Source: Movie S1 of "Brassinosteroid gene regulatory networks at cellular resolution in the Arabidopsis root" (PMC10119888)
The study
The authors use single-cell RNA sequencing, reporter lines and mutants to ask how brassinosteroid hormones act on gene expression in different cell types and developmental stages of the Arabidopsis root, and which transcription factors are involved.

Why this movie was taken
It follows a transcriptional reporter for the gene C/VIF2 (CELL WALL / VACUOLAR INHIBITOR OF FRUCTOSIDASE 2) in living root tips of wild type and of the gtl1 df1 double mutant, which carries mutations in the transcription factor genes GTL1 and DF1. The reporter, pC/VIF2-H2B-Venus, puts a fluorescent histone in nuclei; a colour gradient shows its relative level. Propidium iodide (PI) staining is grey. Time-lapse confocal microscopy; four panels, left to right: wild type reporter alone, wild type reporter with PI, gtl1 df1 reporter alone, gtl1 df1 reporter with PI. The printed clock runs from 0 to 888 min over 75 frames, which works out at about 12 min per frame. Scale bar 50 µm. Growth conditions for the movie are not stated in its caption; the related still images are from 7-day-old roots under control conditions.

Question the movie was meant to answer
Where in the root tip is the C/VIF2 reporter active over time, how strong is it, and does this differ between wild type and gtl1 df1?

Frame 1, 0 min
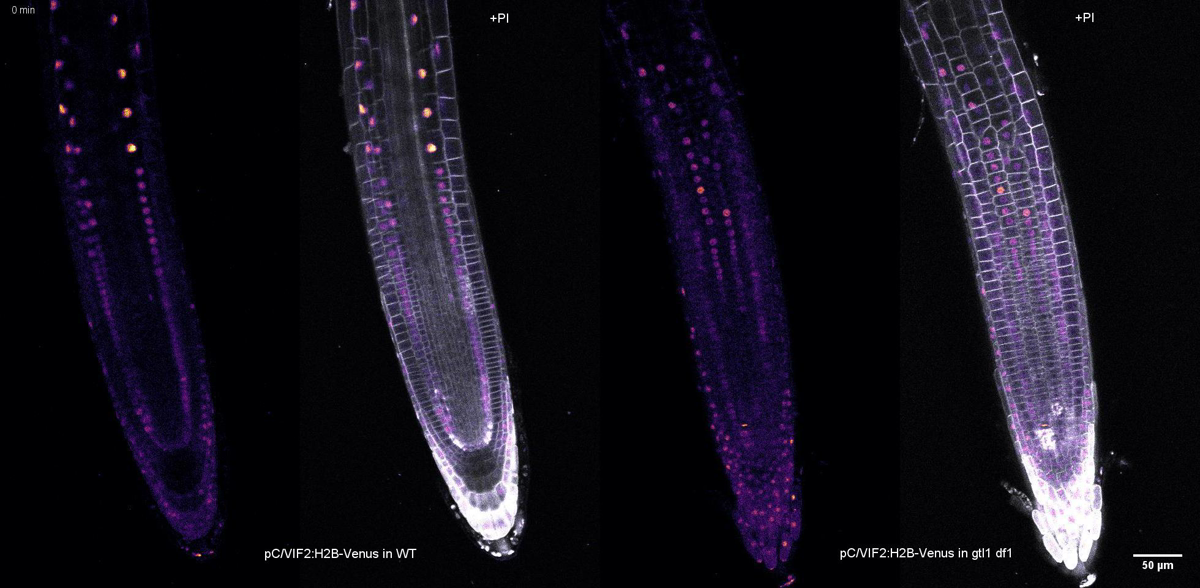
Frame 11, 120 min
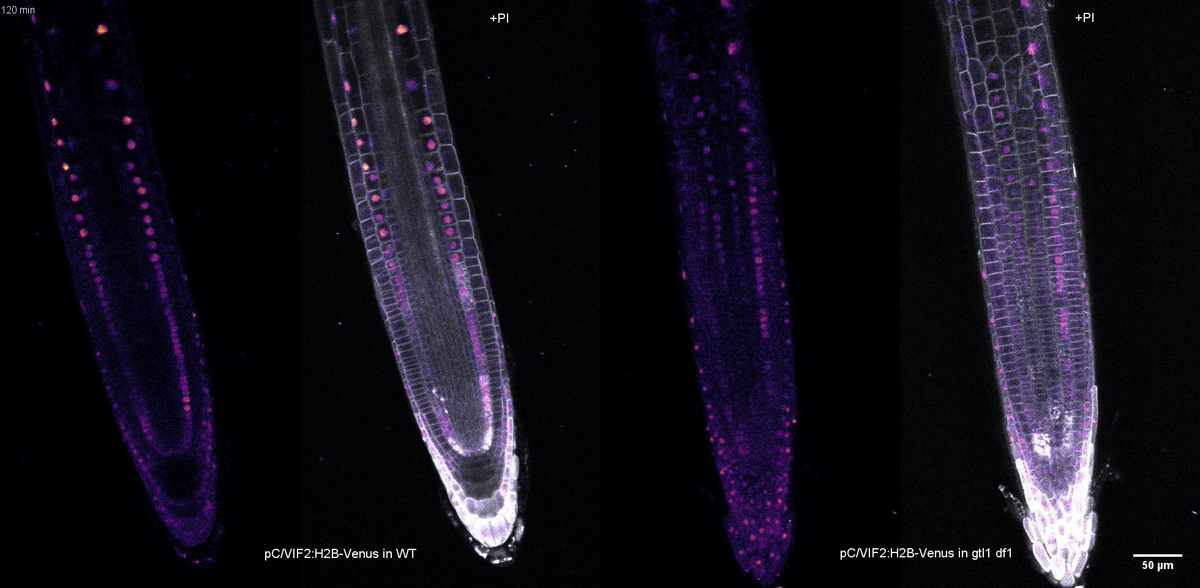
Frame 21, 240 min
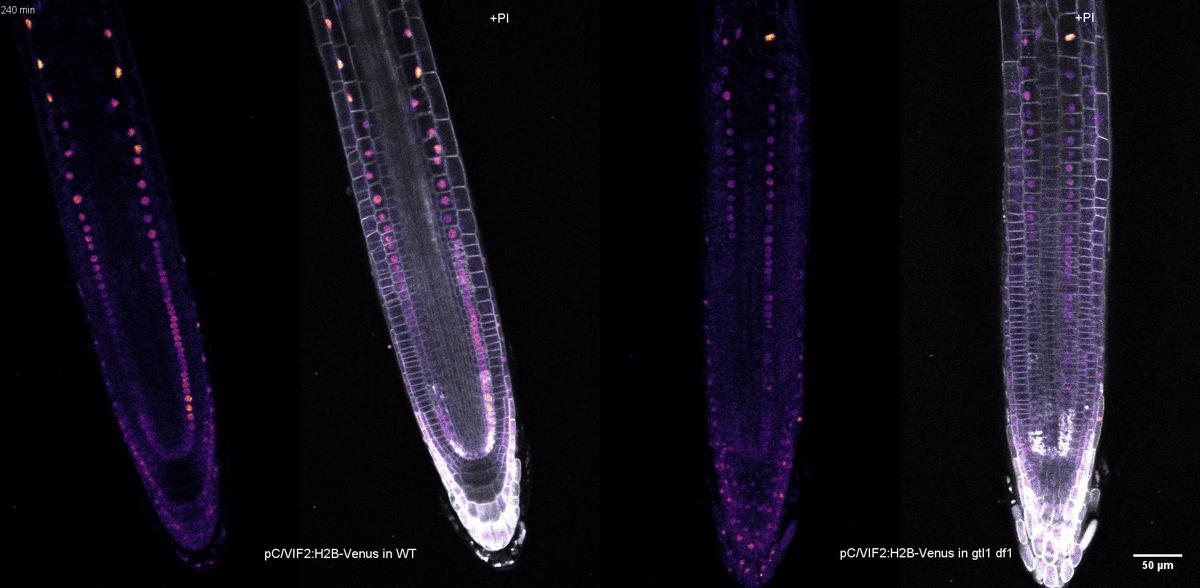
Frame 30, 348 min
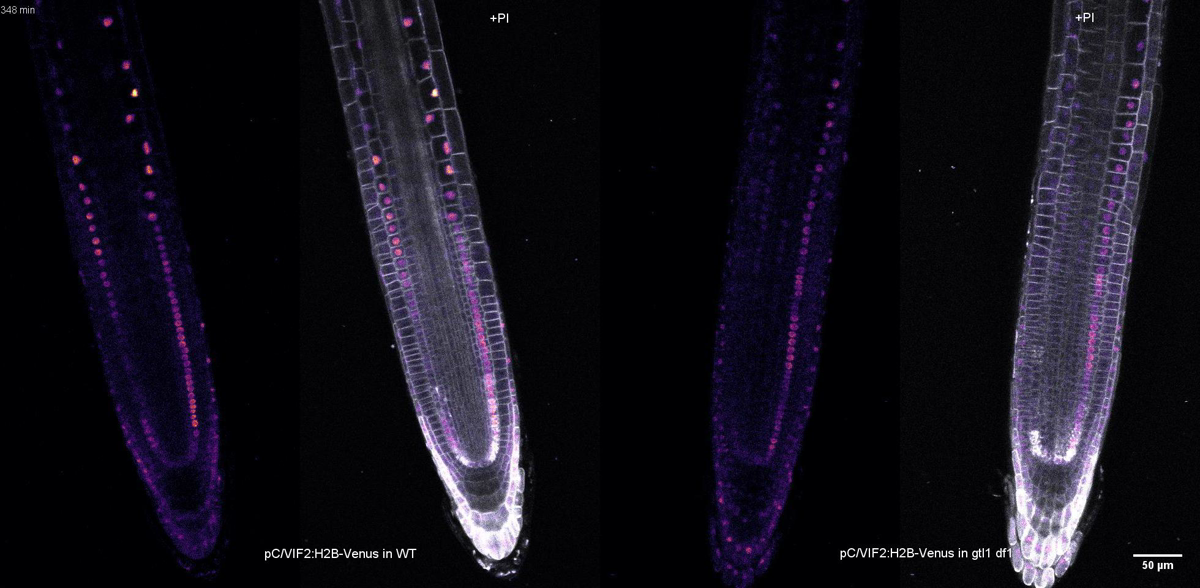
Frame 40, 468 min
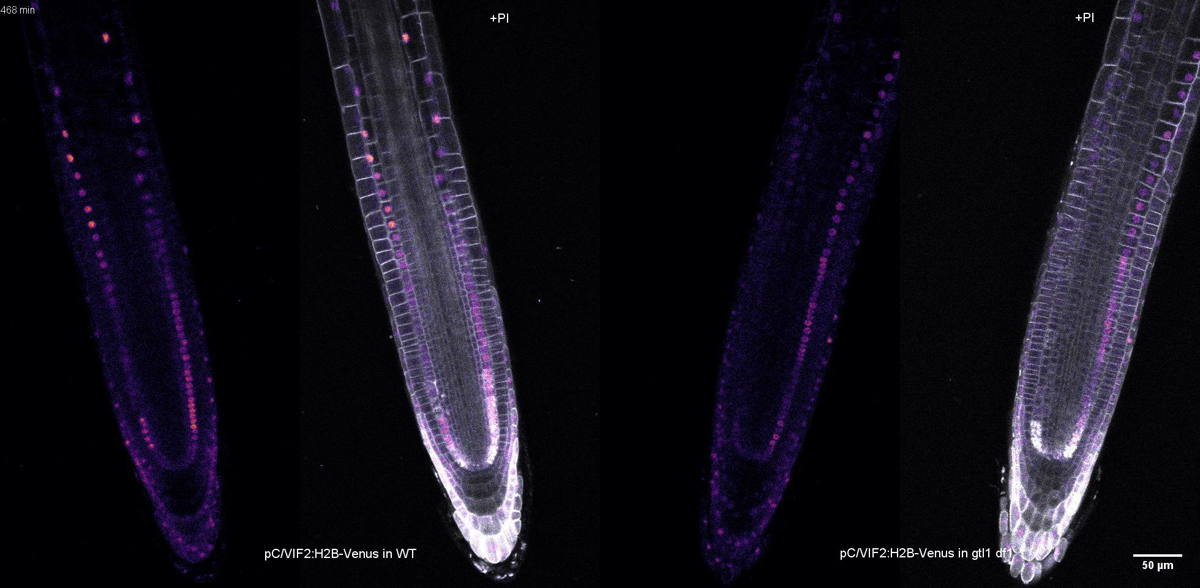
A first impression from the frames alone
A sharp-edged, cell-filling PI-channel domain beside the niche lengthens in wild type but hardly in gtl1 df1. Cells in a U around the niche fill with signal in the PI overlay, whereas meristem cells just shootward show mainly wall outlines. In wild type the arms reach about 100 µm on both flanks by the end, from roughly half that at the start. In the mutant the domain stays short and uneven, with a blocky arm on one flank and a thin arm on the other. The signal ends at a cell boundary, and Venus-positive cells inside it still divide, so simple PI entry into dead cells is unlikely. Possible causes are transient plasma membrane permeability, a cell wall or apoplastic state, autofluorescence or an undeclared transgene signal. If the upper edge rides on the same cells, the label is inherited or retained; if cells cross it, the edge marks a physiological boundary. Section drift could make either arm look longer.

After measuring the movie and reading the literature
Bright cell files beside root stem cells
In one wild-type and one mutant root, young cells beside the stem cells glow inside in the red dye channel; in the three arms that could be tracked (of four) the upper border moved up roughly with the growing tissue, so the longer block in wild type is not evidence that the mutation matters.

Two tests that matter could not be made: no cell lineage was traced through divisions, and the chemistry of the signal cannot be read from a processed movie. There is one root per genotype and no second movie.

What the first reader saw is real. Subtracting the reporter panel from the overlay leaves a granular, cell-filling signal in ground-tissue files beside the stem-cell niche in all four arms of the two roots. Three arms have a sharp upper edge, 1.5-2.8 µm wide; the mutant's right arm is graded and was not tracked.

Does the edge mark a place or particular cells? I straightened the arms and compared the edge with wall motion. All three tracked edges climb with the walls. Two agree with local tissue motion within 1 µm (60 against 60; 13.5 against 12.7); the wild-type right edge travelled 41 µm while tissue moved 48, a lag of about one cell. That arm leaves room for a cell lost or crossing. Paths and edge seeds were set by hand. A fixed boundary is unlikely; inheritance of the label by a lineage is plausible but inferred.

Brightness changes too. Both wild-type arms brighten inside (96 to 165; 87 to 158) while stele stays near 70. But tissue just above the edge also brightens, nearly doubling on the left (60 to 114), so the limit is not absolute. A change of focal plane around frames 44-52 may contribute.

The genotype claim weakens. The mutant edge moves fewer micrometres per hour (1.1 against 2.6 and 4.4), but its block is shorter and tissue moves faster farther from the niche. Relative elongation was 0.030 per hour against 0.024 and 0.040; tissue speed at 70 µm was 2.2 against 2.1. The mutant was off its median plane until about frame 30. Whether genotype set the starting lengths is untested.

The source could be PI taken up during long exposure on PI agar, or a red membrane protein: the construct carries pUBQ10-mScarlet-LTI6, whose emission overlaps the movie's PI band. The text passages read do not mention the domain, and the Fig. 7F stills of both genotypes lack it, under different settings. Several supplementary figures were not opened.

The nearest opened paper shows PI entering meristem cells after a permeabilising peptide, without a moving ground-tissue edge. I rate this a modest, possibly technical observation. Unstained reporter roots and stained non-transgenic roots, imaged as stacks, would decide.

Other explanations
1. Fixed positional boundary that cells cross. Against: 3 of 3 tracked edges climb with the walls. For: WT right lags by 6.7 µm, and in its second half tissue above moves faster than the edge. 0.15 for some crossing or recruitment; a wholly fixed boundary 0.05.
2. gtl1 df1 limits the domain. For: shorter block and slower absolute edge. Against: relative elongation overlaps and tissue speed at 70 µm matches; 1 root each; early mutant plane unusable. 0.1, untested: a shorter start could itself be genotype-dependent.
3. Section drift or focus. For: plane changes in both roots. Against as whole cause: parallel tracks across the change and lengthening on both WT flanks. 0.15 whole cause; likely contributor to brightness.
4. Red membrane transgene. For: Methods say the construct carries pUBQ10-mScarlet-LTI6, imaged elsewhere at 590-660 nm, overlapping the movie's 580-650 nm 'PI' band. Against: granular filling rather than an outline; no filled U in 2 of 2 Fig. 7F stills, though settings differed. 0.3.
5. Dead cells. Against: not nuclear-enriched in the two WT arms tested; Venus nuclei in 3 of 4 arms; cells appear to subdivide by eye in one arm. 0.05.
6. Venus bleed-through. Against: no positive PI-Venus relation in WT; mutant left is bright with almost no Venus. 0.02.

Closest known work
Nearest opened: PMC6086028 (keyword passages). Same: PI inside Arabidopsis root-meristem cells. Differs: caused by a permeabilising peptide, nuclei and cytoplasm stained, not confined to ground-tissue files, no moving edge followed. Left as new: a PI-channel block in ground tissue with an edge that moves with growth, in 3 tracked arms of 2 roots.
PMC6446972 (opened, keyword passages): long-term tracking of niche divisions; cortex median cycle 23.0 h, endodermis 20.8 h. Same: displacement of ground-tissue descendants. Differs: nuclear reporter; no such domain in the passages read.
PMC5498147 (opened): TipTracker method; no match for propidium.
PMC2442066 (not opened; title and opening only): SYTOX dyes for non-viable cells.
Five topical searches found no description; the search covers titles and abstracts only, so a remark inside a paper would be missed.

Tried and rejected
Failure of the mutant to lengthen: not upheld on relative elongation, although its absolute edge speed is lower. Wholly fixed boundary: disfavoured in 3 of 3 tracked arms. Broad-window tissue motion did not match the edge in WT: above/below 58/36 against edge 41 (right), 66/47 against 60 (left), 12.7/12.7 against 13.5 (mutant left); edge between the two is expected for a material edge, so the ±12 µm window was added afterwards. Narrow windows 1.5-16 µm above/below gave 54/20, 69/32, 12/14. Nuclear exclusion was largely a clipping artefact: in unclipped pixels absent or small on WT right, modest on WT left. A dark nucleus in an early mutant cell was not confirmed in frames 1-4 and was weak in 8 and 11. Mutant right was not tracked. A back-extrapolation of when the label began was dropped as too uncertain.

